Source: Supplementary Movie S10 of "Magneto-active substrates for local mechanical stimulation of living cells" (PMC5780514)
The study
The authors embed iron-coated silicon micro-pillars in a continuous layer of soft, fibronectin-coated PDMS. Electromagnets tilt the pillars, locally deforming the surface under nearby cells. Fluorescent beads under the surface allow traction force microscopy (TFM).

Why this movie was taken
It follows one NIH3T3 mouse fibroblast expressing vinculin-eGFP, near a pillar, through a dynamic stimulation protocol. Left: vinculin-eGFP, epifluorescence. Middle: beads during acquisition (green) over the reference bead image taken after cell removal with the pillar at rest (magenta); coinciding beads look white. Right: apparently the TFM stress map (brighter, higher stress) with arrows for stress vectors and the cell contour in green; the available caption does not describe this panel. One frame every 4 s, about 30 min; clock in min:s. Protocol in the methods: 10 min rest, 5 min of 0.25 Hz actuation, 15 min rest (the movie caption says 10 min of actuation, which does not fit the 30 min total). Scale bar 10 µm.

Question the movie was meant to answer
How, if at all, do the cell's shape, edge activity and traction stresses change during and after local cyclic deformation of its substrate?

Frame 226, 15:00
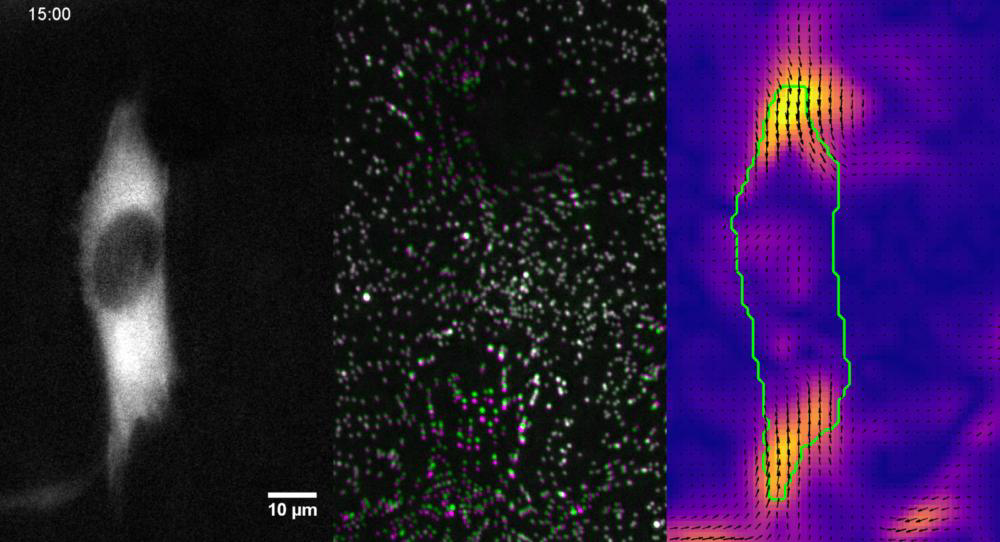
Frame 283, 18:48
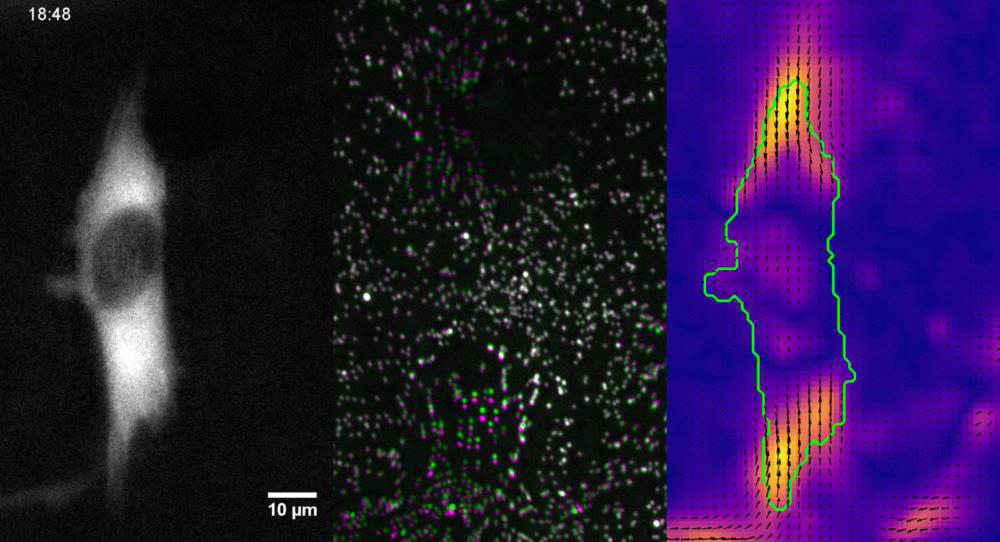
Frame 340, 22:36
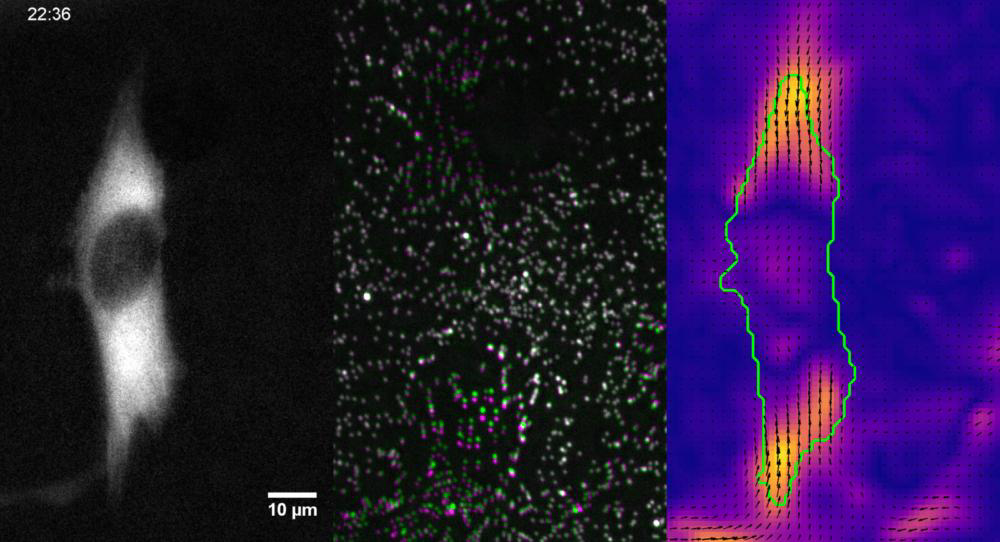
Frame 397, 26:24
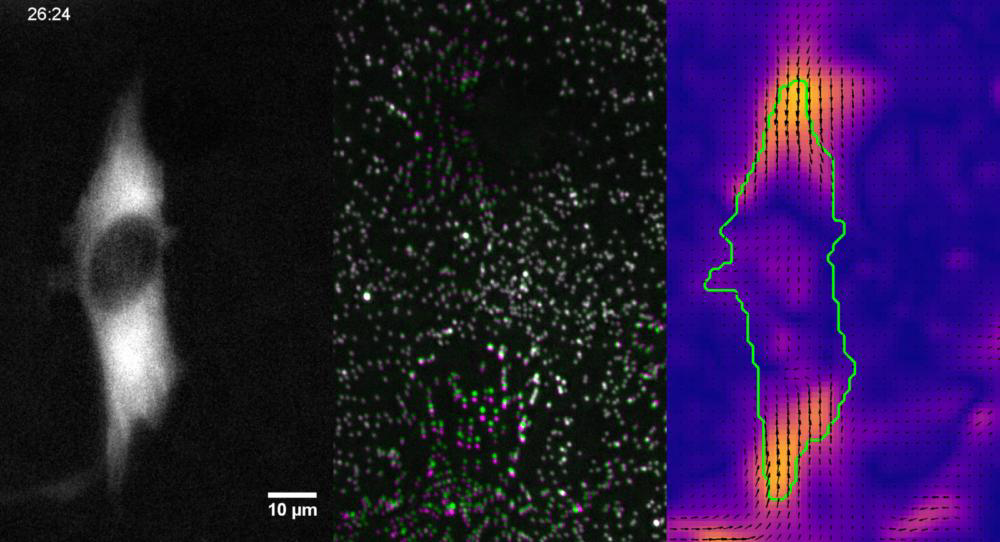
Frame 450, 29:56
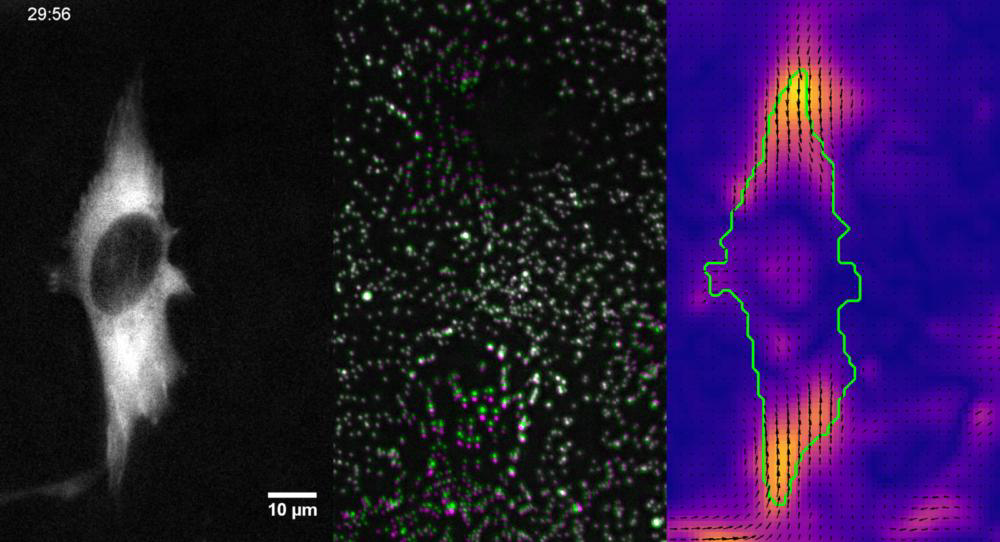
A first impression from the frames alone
A small new traction focus appears after stimulation and persists as the tip peak weakens. Seen: a distinct patch of moderate stress appears where the upper taper meets the cell body on the side away from the pillar. It is faint at about 17:04, clear by 18:48 and present in nearly all later sampled frames to 29:56. It lies several micrometres above the weak flank patch that faded during actuation, and no comparable focus is seen there at 00:00-09:24. It persists while the tip's peak stress declines. Inference: load may have passed from distal tip adhesions and the old flank patch to a new adhesion site at the shoulder, so the modest upper-end decline would partly be redistribution. The notes did not separate this focus. Vinculin cannot confirm an adhesion because the eGFP image was soft until about 27:50.

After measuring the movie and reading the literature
An existing foothold takes more load after shaking
In the one fibroblast that could be measured, a small spot on its far flank roughly doubled its pull in the minutes after local substrate shaking, at a place that already held an adhesion, while a neighbouring spot lost its pull; the paper's own before/after stress map already shows this, and whether the shaking caused it is untested.

Two things cannot be tested here: whether the pillar caused the change, since no stress map of an unstimulated cell is supplied, and whether one plaque persisted through the blurred frames. Everything below concerns one cell.

The traction focus is real. The far shoulder pulled at 285±10 Pa through ten minutes of rest, then rose to 460 and 572 Pa. It crept up late in actuation, passed the rest mean by 5 SD at 15:00 and was half-way at about 16:24, earlier than the first reader saw. The change, +388 Pa, compares with 13 Pa SD in cell-free boxes. I rebuilt tractions from the bead panel with two window sizes and split frames: in 4 of 4 the shoulder's pull towards the cell body rose, while the opposite pull at the old flank patch shrank and the lower end stayed steady. The size is less certain: magnitude rose about 1.2-1.5-fold there, against two-fold in the authors' map.

Vinculin answers part of the reader's inference. In sharp frames the shoulder held a plaque in 8 of 8 blocks at rest and 4 of 4 after refocusing, with unchanged contrast; the brighter flank plaque faded to background texture. So the traction peak is new, but an adhesion there is not. The late plaque lies about 2.5 µm lower, so sliding or replacement remains possible. The cell edge at the old flank did not retract, so that patch lost traction and plaque without visible detachment.

Redistribution within the upper end is the best account. Transfer from the tip is weaker: the shoulder gained 17-18 nN, the tip region lost 92-99 nN in the authors' map, and tip magnitude hardly changed in mine. Flank and shoulder pull in opposite directions, so this is not one force handed over; masking by the opposite patch could add to the apparent rise.

Spontaneous turnover is a serious rival for the cause. Upper-cell boxes shifted by up to 545 Pa during rest, and the neighbouring cell's patch by over 370 Pa. The flat rest baseline at the shoulder speaks for a link to actuation, but from one event.

The paper already has it: Fig. 6C's difference map shows a strong red spot here, and the text says forces were redistributed in alternating reinforced and relaxed areas, with no clear trend in ten cells. Figs 5, S8 and S11 add nothing on this site. Uneven loading of remaining fibroblast adhesions after others fail is published (PMC8964583). Only the slow time course and the pre-existing plaque are left unreported.

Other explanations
(1) A new plaque replaced the old one at the shoulder, about 20%. For: the late plaque lies about 12 px (2.5 µm) lower than the rest plaque, more than any linked bead moved (4.1 px). Against: contrast is the same and a row of plaques existed along this edge from the start. Untested through the blur. (2) Ordinary spontaneous turnover, not caused by the pillar, about 45% (a rival for the cause, compatible with redistribution). For: boxes in this cell's upper end changed by -460 to +545 Pa over 8 min of rest, the flank was already fading, and the neighbouring cell's patch changed by -373 to -452 Pa. Against: the shoulder was flat for 10 min and turned up around the end of actuation (1 event). (3) TFM cross-talk: an opposite-pulling patch about 8 µm away masked the shoulder until it faded, about 15% as sole cause. For: with the coarser window the rest shoulder component is near zero beside the opposite flank. Against: flank loss at rest gave no shoulder gain, and most of the shoulder rise followed most of the flank loss. (4) Noise, one bead, drift or focus, about 3%: 4 of 4 reconstructions, 10 of 10 beads, box SD 13 Pa.

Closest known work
PMC5780514 (opened): the source; plots the same reinforcement spot and states redistribution; lacks its time course and the plaque comparison. PMC8964583 (opened, passages and the rupture section), nearest outside paper: microneedle-sheared fibroblasts with TFM; after adhesion patches ruptured, almost all other patches rose unequally, and load on some fell before rupture. Same: unequal load rise on existing adhesions as others fail. Differs: direct shearing, seconds, visible rupture, polyacrylamide. PMC6299284 (opened, passages): stretched and released fibroblasts; traction on average 13% below baseline ten minutes later. Differs: whole-cell totals, global stretch. Search openings only, not opened: PMC2675060 (reinforcement versus fluidization), PMC11217342 (traction rise before adhesion sliding). Left as new: only the slow time course and the pre-existing plaque, in one cell.

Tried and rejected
Checks failed or returned nothing and were rewritten. A check stopped at its last control window; its tip-to-reference displacement hit the 10 px search limit and is not used. My first report said the flank adhesion 'let go' with edge retraction; the edge at that site did not retract, so this is withdrawn. Near the shoulder (y 192) the focused edge moved in from 82-87 to 90-92 px; larger values in blurred frames are not trusted. Stress contour lies about 5-18 px outside the vinculin edge, so foci pair with plaques only to a few micrometres. My reconstruction is noisy, with edge artefacts and an arbitrary modulus; used for direction and relative change only. Vinculin contrast during blur (frames 160-424) is not interpreted. Searches 21 and 22 gave no closer match.

